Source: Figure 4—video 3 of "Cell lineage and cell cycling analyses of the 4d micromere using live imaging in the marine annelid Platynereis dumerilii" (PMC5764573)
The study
The authors film live embryos by confocal microscopy and trace by hand, cell by cell, the descendants of 4d, an embryonic cell that divides into a left (ML) and a right (MR) mesoblast.

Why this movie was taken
It is one of a set that each highlight one branch of the ML lineage in the same embryo (Sample A), here 3ml, the 'm' daughter from the third division of the left mesoblast. The wild-type embryo was injected in its D quadrant at the four-cell stage with mRNAs for HistoneH2A-mCherry (nuclei), mVenus-Cdt1(aa1-147) (cell cycle reporter, nuclear) and EGFP-caax (membranes); all fluorescence is shown in grey and uninjected regions are dark. Coloured balls are manually placed tracking spots, not signal: blue/cyan, ML lineage; yellow, 3ml and its descendants; orange, some MR cells; pink/magenta, putative primordial germ cells. Single panel, lateral 3D view, posterior to the right, dorsal up. Only about 60 µm depth from the posterior side was imaged. Stacks every 10 min from about 8 h after fertilization; elapsed time is printed (h:min:s). Scale bar 20 µm.

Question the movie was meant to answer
Where do 3ml and its descendants lie over time, and how do they divide and move relative to the rest of the ML lineage?

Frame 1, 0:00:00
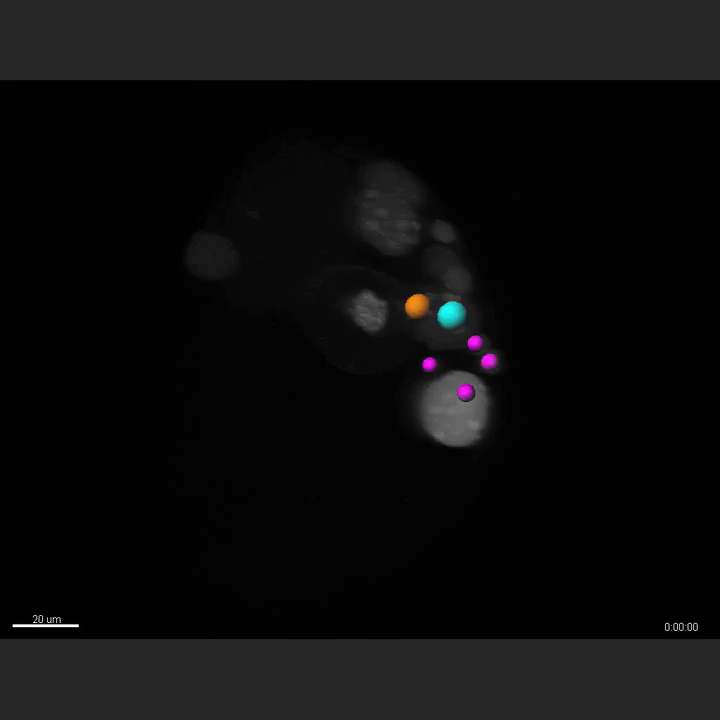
In this *Platynereis* embryo, the 4d lineage has already split into left and right mesoblasts, and 3ml has yet to be born. 4d is a D-quadrant descendant of spiral cleavage. In annelids, its bilateral daughters ML and MR typically act as stem cell-like mesoblasts, dividing unequally and repeatedly to build left and right mesodermal bands. Their earliest small daughters are putative primordial germ cells, whereas later daughters contribute mainly to mesoderm. The experiment asks where the small daughter of ML's third division goes, and how it and its progeny divide relative to their ML relatives.

One tracked ML cell lies beside one MR cell in the posterior dorsal region, with four small putative germ cells clustered just ventral and posterior to them. Four such cells fit two completed unequal divisions on each side, and the absence of any 3ml marker puts ML before its third division.

H2A-mCherry and Cdt1 both label nuclei in the same grey, so brightness alone cannot assign cell cycle phase. The large, smooth, bright body ventrally is probably a yolky macromere's nucleus, overlapped by a germ cell marker in projection; the mottled dorsal nuclei may be D-quadrant ectoderm. Dark regions are uninjected quadrants or lie beyond the imaged depth, not empty.

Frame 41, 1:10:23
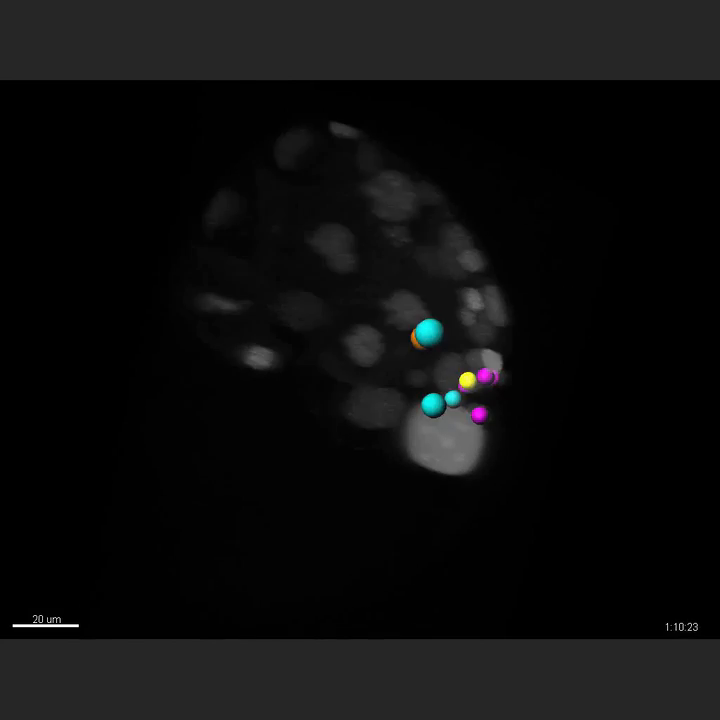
ML is cycling quickly as a stem-like mesoblast, while the small daughter it just produced, 3ml, pauses. 3ml has been born by 0:12:38, a second small ML daughter, 4ml, appears by 0:41:30, and a third ML-derived cell, 5ml, by 1:10:23; separate views highlighting each branch of the same tracks confirm these identities. That is about one division every 30 minutes. 3ml stays undivided throughout, next to the putative germ cells at the posterior end, with 4ml just ventral and anterior to it. The daughters therefore probably stay near their birth site as ML adds younger cells on the inner side.

The newest cell's marker is clearly larger than those of 3ml and 4ml, which hints at a less unequal division, though markers are placed by hand. Small shifts of ML and MR go back and forth, so they do not show migration.

Neighbouring D-quadrant cells pass through mitosis, with condensed chromosomes at 0:45:07, leaving more and smaller nuclei dorsally. The probable macromere nucleus stays single.

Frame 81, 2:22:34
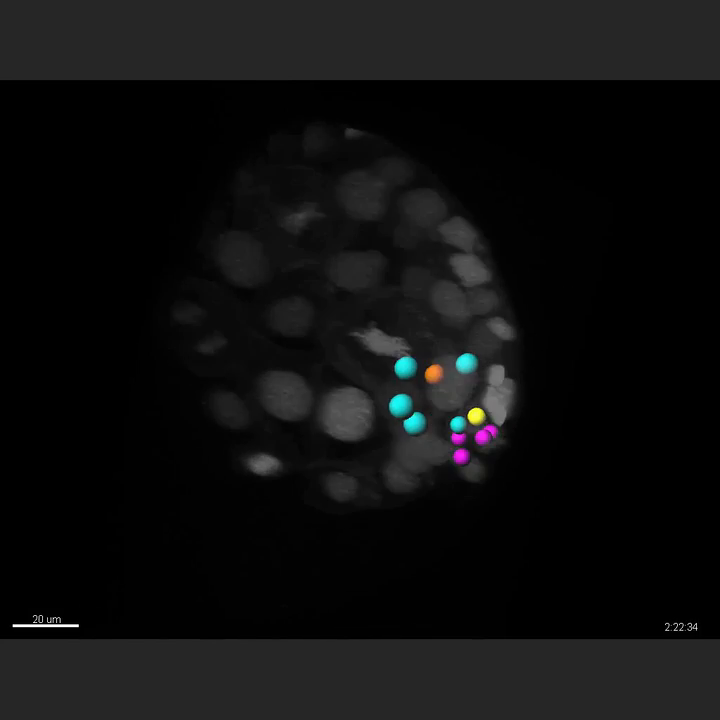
ML keeps budding at a steady pace but its daughters are now larger, while 3ml stays out of division. A fourth ML daughter, 6ml, appears by 1:50:05 between ML and 5ml; it could be mistaken for a product of 5ml, but lineage tracks of this embryo that highlight 5ml and 6ml show 5ml still single. ML then divides again by 2:22:34, leaving two similarly sized cells at its site, consistent with a more equal division. These last two intervals are about 40 and 32 minutes, so ML's cycle has lengthened only slightly. What changes is mainly the size asymmetry, so each later daughter probably takes a bigger share of ML's cytoplasm. MR's marker also shrinks, perhaps a matching division.

3ml and 4ml remain single beside the putative germ cells, more than two hours after 3ml's birth. The four larger cells lie mostly anterior and dorsal to them, perhaps the start of the left mesodermal band.

The large ventral nucleus is not arrested: by 2:04:31 its signal spreads through the cell around condensed chromatin, indicating envelope breakdown and mitosis, which makes the earlier macromere identification less certain. Dorsal neighbours also divide, several at once at 1:46:28.

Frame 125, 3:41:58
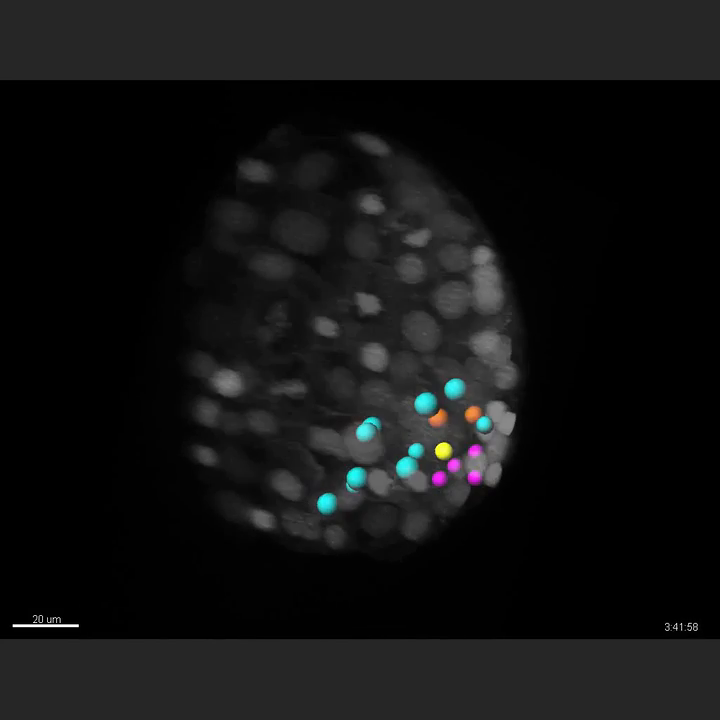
The left mesodermal band is now taking shape: ML's larger descendants divide and spread anteriorly and ventrally while 3ml remains a single cell. The other marked ML cells double from five to ten. The anterior pair multiplies first, 6ml by 2:40:37 and 5ml by 3:02:16, forming a row of cells. The two dorsal cells both divide by 3:13:05, one of them unequally, leaving a small new cell at the posterior edge. Lineage tracks of this embryo that highlight 8ML mark this small cell as 8ML, the continuation of ML's own line. The asymmetry has therefore reversed: ML earlier kept the larger share, but now its stem-line cell is the small one and the larger sister, 8ml, stays dorsally. A 6ml descendant divides again by 3:31:08, one daughter settling beside the more anterior dorsal descendant.

The leading cell ends about 36 µm from the nearest germ cell, up from roughly 27 µm. Repeated displacement in one direction suggests that division is combined with active migration or tissue rearrangement, which these markers cannot separate.

3ml, undivided for over three hours, shifts slightly anterior relative to the germ cells, with 4ml still just ahead. Both cycle much more slowly than their larger relatives. A second marked MR cell from 2:33:23 fits the division suspected earlier.

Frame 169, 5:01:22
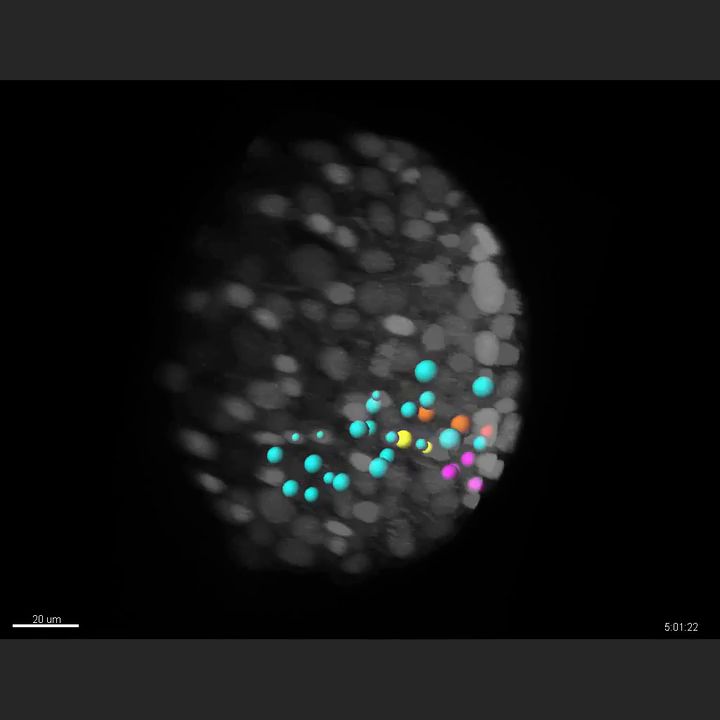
3ml has finally divided, about four hours after its birth: it is single at 4:07:13 and a pair by 4:21:40, the posterior daughter next to the germ cells and the anterior one ahead. The pause was therefore a long cycle, not permanent exit. The anterior daughter's larger marker hints at unequal division. 4ml, followed in its own highlighted tracks, divides at the same ten-minute time point, and its daughters soon carry a larger anterior and a smaller posterior marker as well. Since 4ml was born about half an hour after 3ml, a fixed timer counted from birth would not bring them into step; a shared cue or their similar small size is more likely.

By 5:01:22 both 3ml daughters have shifted forward, roughly 10 and 17 µm from the nearest germ cell, and a larger ML cell occupies the space behind them. They may be migrating, or be carried forward as the posterior tissue rearranges and the band extends.

The other ML cells roughly double, from ten to about 22, and the band's tip reaches about 54 µm from the nearest germ cell. Large cells remain dorsally, while the small 8ML cell, ML's retained stem line, stays single at the posterior edge. The germ cells show no clear division and stay posterior.

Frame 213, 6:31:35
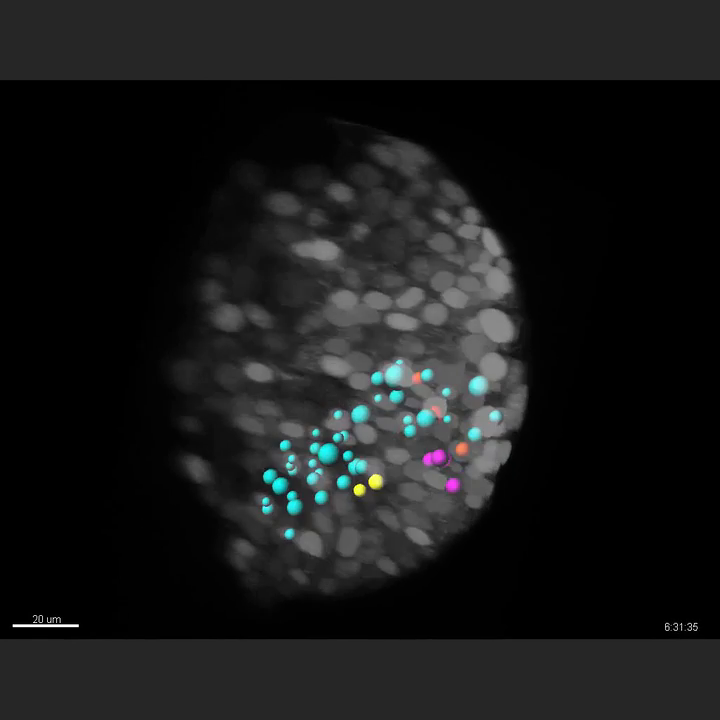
3ml's two daughters now behave differently: the larger one divides again while its smaller sister does not. One large cell remains at 6:02:43 and by 6:17:09 it is replaced by two, making three 3ml descendants; a posterior view of the same tracks also shows three. This comes about two hours after that daughter's birth, or half of 3ml's own cycle. It supports an unequal 3ml division, with the larger daughter probably inheriting more cytoplasm and cycling sooner. By 6:31:35 the smaller sister's marker is missing from both views, so it is either enclosed by other ML cells or no longer tracked.

Between 5:15:48 and 5:33:51 the two sisters exchange dorsoventral order: the larger sinks ventrally while the smaller rises. The larger cell's progeny now sit on the ventral edge of the band, roughly 19 and 24 µm from the nearest germ cell. Swapping places with a sister suggests cell rearrangement or migration rather than passive carriage alone.

Other ML cells rise to about 40, many of them small, but the band's tip gets no farther from the germ cells. Growth now thickens the band and tilts it ventrally. Large dorsal cells persist among small neighbours, while the small 8ML cell still waits undivided posteriorly. The germ cells shift inward without visible division.

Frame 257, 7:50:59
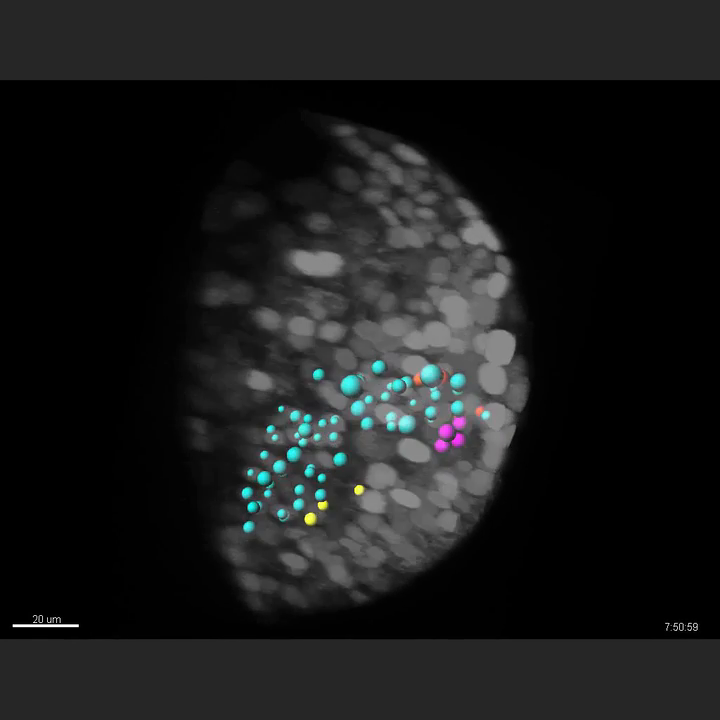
The 3ml branch advances with the left mesodermal band and leaves the germ cells farther behind. Its two visible cells move anteriorly and ventrally along the band's ventral edge, mostly before about 7:11:17: they go from about 19 and 24 µm to about 36 and 44 µm from the nearest germ cell in 40 minutes, then slow. At 7:50:59 a third tracked cell trails at about 28 µm, behind cells at about 40 and 46 µm. The trailing and middle cells are equal in size and flank the place where the larger cell of the pair stood at 7:43:46, so that cell probably just divided, about an hour and a half after its birth. The trailing cell could instead be the missing sister coming back into view.

ML's own stem line also restarts: tracks highlighting 8ML show it dividing unequally by about 6:42, after three and a half hours as a single cell, the small daughter lying posteriorly. Other work dates DNA synthesis in the mesodermal posterior growth zone from about 14 hours after fertilization [PMC3348064], close to this time.

The other ML cells rise only from about 40 to 50, slower than before. They part into an anterior-ventral group of many small cells and a posterior-dorsal group that keeps the largest ones. The tip again lies farther from the germ cells, partly because these shift dorsally. All four form a tight cluster beneath the large ML cells, with no visible division.

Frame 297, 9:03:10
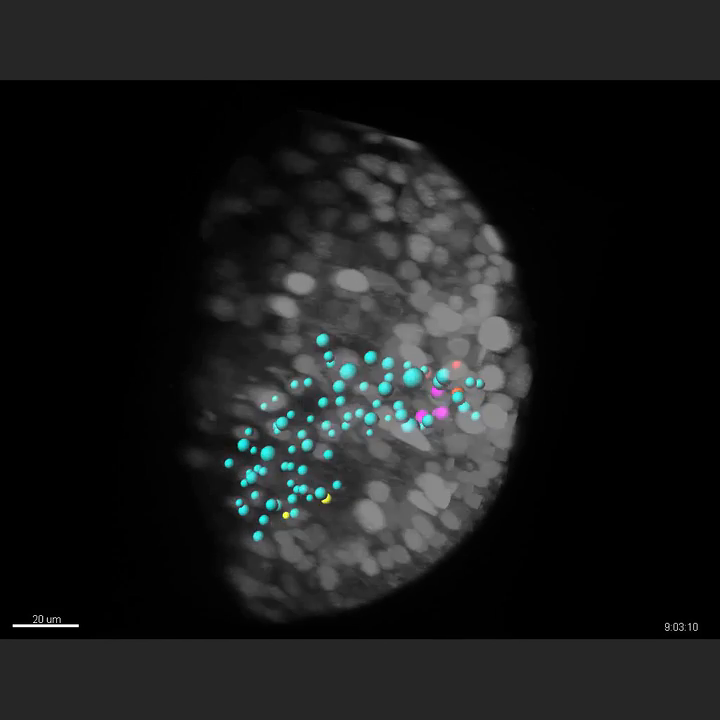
The left mesodermal band becomes continuous, and the 3ml branch is drawn into its ventral edge rather than leading it. The trailing 3ml descendant moves about 10 µm anteriorly and meets other ML cells, mostly by 8:27:05. The foremost moves less and now lies about 52 µm from the nearest germ cell. Only two of the three are visible at the end; the middle one is also missing from a posterior view, so it is enclosed by neighbours or no longer tracked, and no new 3ml division is evident.

The other ML cells rise from about 50 to roughly 70. From 8:12:39 small cells bridge the gap between the posterior-dorsal and anterior-ventral groups, so the separation I described was temporary. The band's front advances little, so new cells mainly fill and thicken it. A few large cells persist dorsally, still possible sources of smaller ones.

The germ cells loosen from their tight cluster and shift inward, dorsally and anteriorly. Several ML cells now lie posterior to them, among them both daughters of 8ML, the retained stem line. Their place behind the germ cells fits a contribution to the mesodermal posterior growth zone, since other work finds the germ cell cluster at that zone's anterior edge [PMC3348064].

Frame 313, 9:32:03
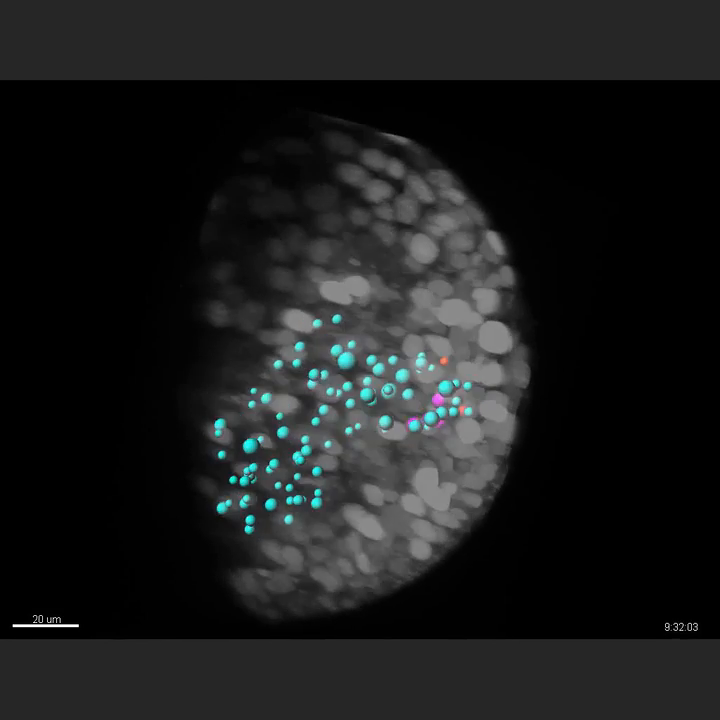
The left mesodermal band now consolidates more than it advances, and the 3ml branch can no longer be followed among its ML relatives. Only one 3ml descendant, probably the trailing one, is visible from 9:10:23 to 9:24:49. It holds its place at the band's ventral edge beside other ML cells, and none is visible by 9:32:03. None remains in a posterior view of the same time point either, so the tracks most likely end here; this shows neither death nor further division.

The band's front advances only a few micrometres and the ML total stays near 75. Division probably continues locally: the largest posterior-dorsal marker, present at 9:10:23, gives way to smaller ones by 9:21:13, as if a remaining large cell divided. ML's retained stem line, 8ML, also grows to three cells by 9:10:23, in tracks that highlight it, all close behind the germ cells. Cells between the dorsal and anterior-ventral groups are fewer now, so the continuous band I described is only loosely bridged.

The germ cells show no clear division. ML cells partly cover them from the lateral side, consistent with a deeper position.

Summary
In this *Platynereis* embryo, the left mesoblast ML buds off daughters like a stem cell, first small, then larger ones that build the left mesodermal band. 3ml is born by 0:12:38, and 4ml, 5ml, 6ml and a near-equal seventh division follow at 30 to 40 minute intervals until 2:22:34. An eighth division by 3:13:05 leaves ML's own line as a small posterior cell, 8ML, which then waits about three and a half hours. The larger daughters multiply and spread anteriorly and ventrally, from five marked cells besides 3ml at 2:22:34 to about 22 by 5:01:22 and about 75 at the end. The 3ml branch stays small: one cell for about four hours, two by 4:21:40, three by 6:17:09, possibly four by 7:50:59.

Growth and movement are partly separate. After 5:01:22 the band thickens before its tip advances again, and after about 8:12:39 new cells mostly fill it. Division probably combines with migration or tissue rearrangement, which nuclear tracks cannot distinguish. Some large cells remain dorsally, while 8ML's few progeny stay beside and behind the putative germ cells, which stay posterior without visible division.

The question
The movie answers this partly. Position is clearest: 3ml begins beside the putative germ cells, its two daughters lie roughly 10 and 17 µm from the nearest one at 5:01:22, and three visible descendants lie about 28, 40 and 46 µm away at 7:50:59. They move anteriorly and ventrally along the band's ventral edge, fastest between 6:31:35 and about 7:11:17, while the ML lineage extends both ahead of them and dorsally.

The first division is clear, between 4:07:13 and 4:21:40, far later than those of 5ml and 6ml and in step with 4ml. The second, of the larger daughter, is also clear, between 6:02:43 and 6:17:09. A third by 7:50:59 is probable, but the smaller sister is lost from view after about 6:24 and could be the cell that appears. Final positions are unresolved: no 3ml cell is visible at 9:32:03, from the side or from behind. Final fates are not shown.

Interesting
1. 3ml waits about four hours while ML divides every 30 to 40 minutes. 4ml, born half an hour later, divides at the same time, which argues against a fixed timer counted from birth; 8ML, also small, waits too. Small inherited volume, segregated regulators or a shared cue could set the delay. The delay is well supported, its cause is not. Membrane-based volumes and separated Cdt1 and histone channels could show where the cycle lengthens; altering the size asymmetry would test cause.

2. The larger 3ml daughter exchanges places with its sister between 5:15:48 and 5:33:51, ending ventral to it, and divides first. The sisters may differ in fate or motility. I am confident of the exchange and the division, less of what drives them. Membrane imaging of protrusions and ablation of one sister would test this.

3. The putative germ cells show no division for nine hours, cluster tightly by 7:50:59, then loosen as ML cells partly cover them. This fits quiescence with internalisation by surrounding mesoderm; other work finds that germ cells no longer take up EdU when exposed after 8 hours of development, while the growth zone does so from about 14 hours [PMC3348064]. Confidence in the arrest is good, in the internalisation moderate, since depth is projected. Germline markers, optical sections and mesoderm ablation would test it.

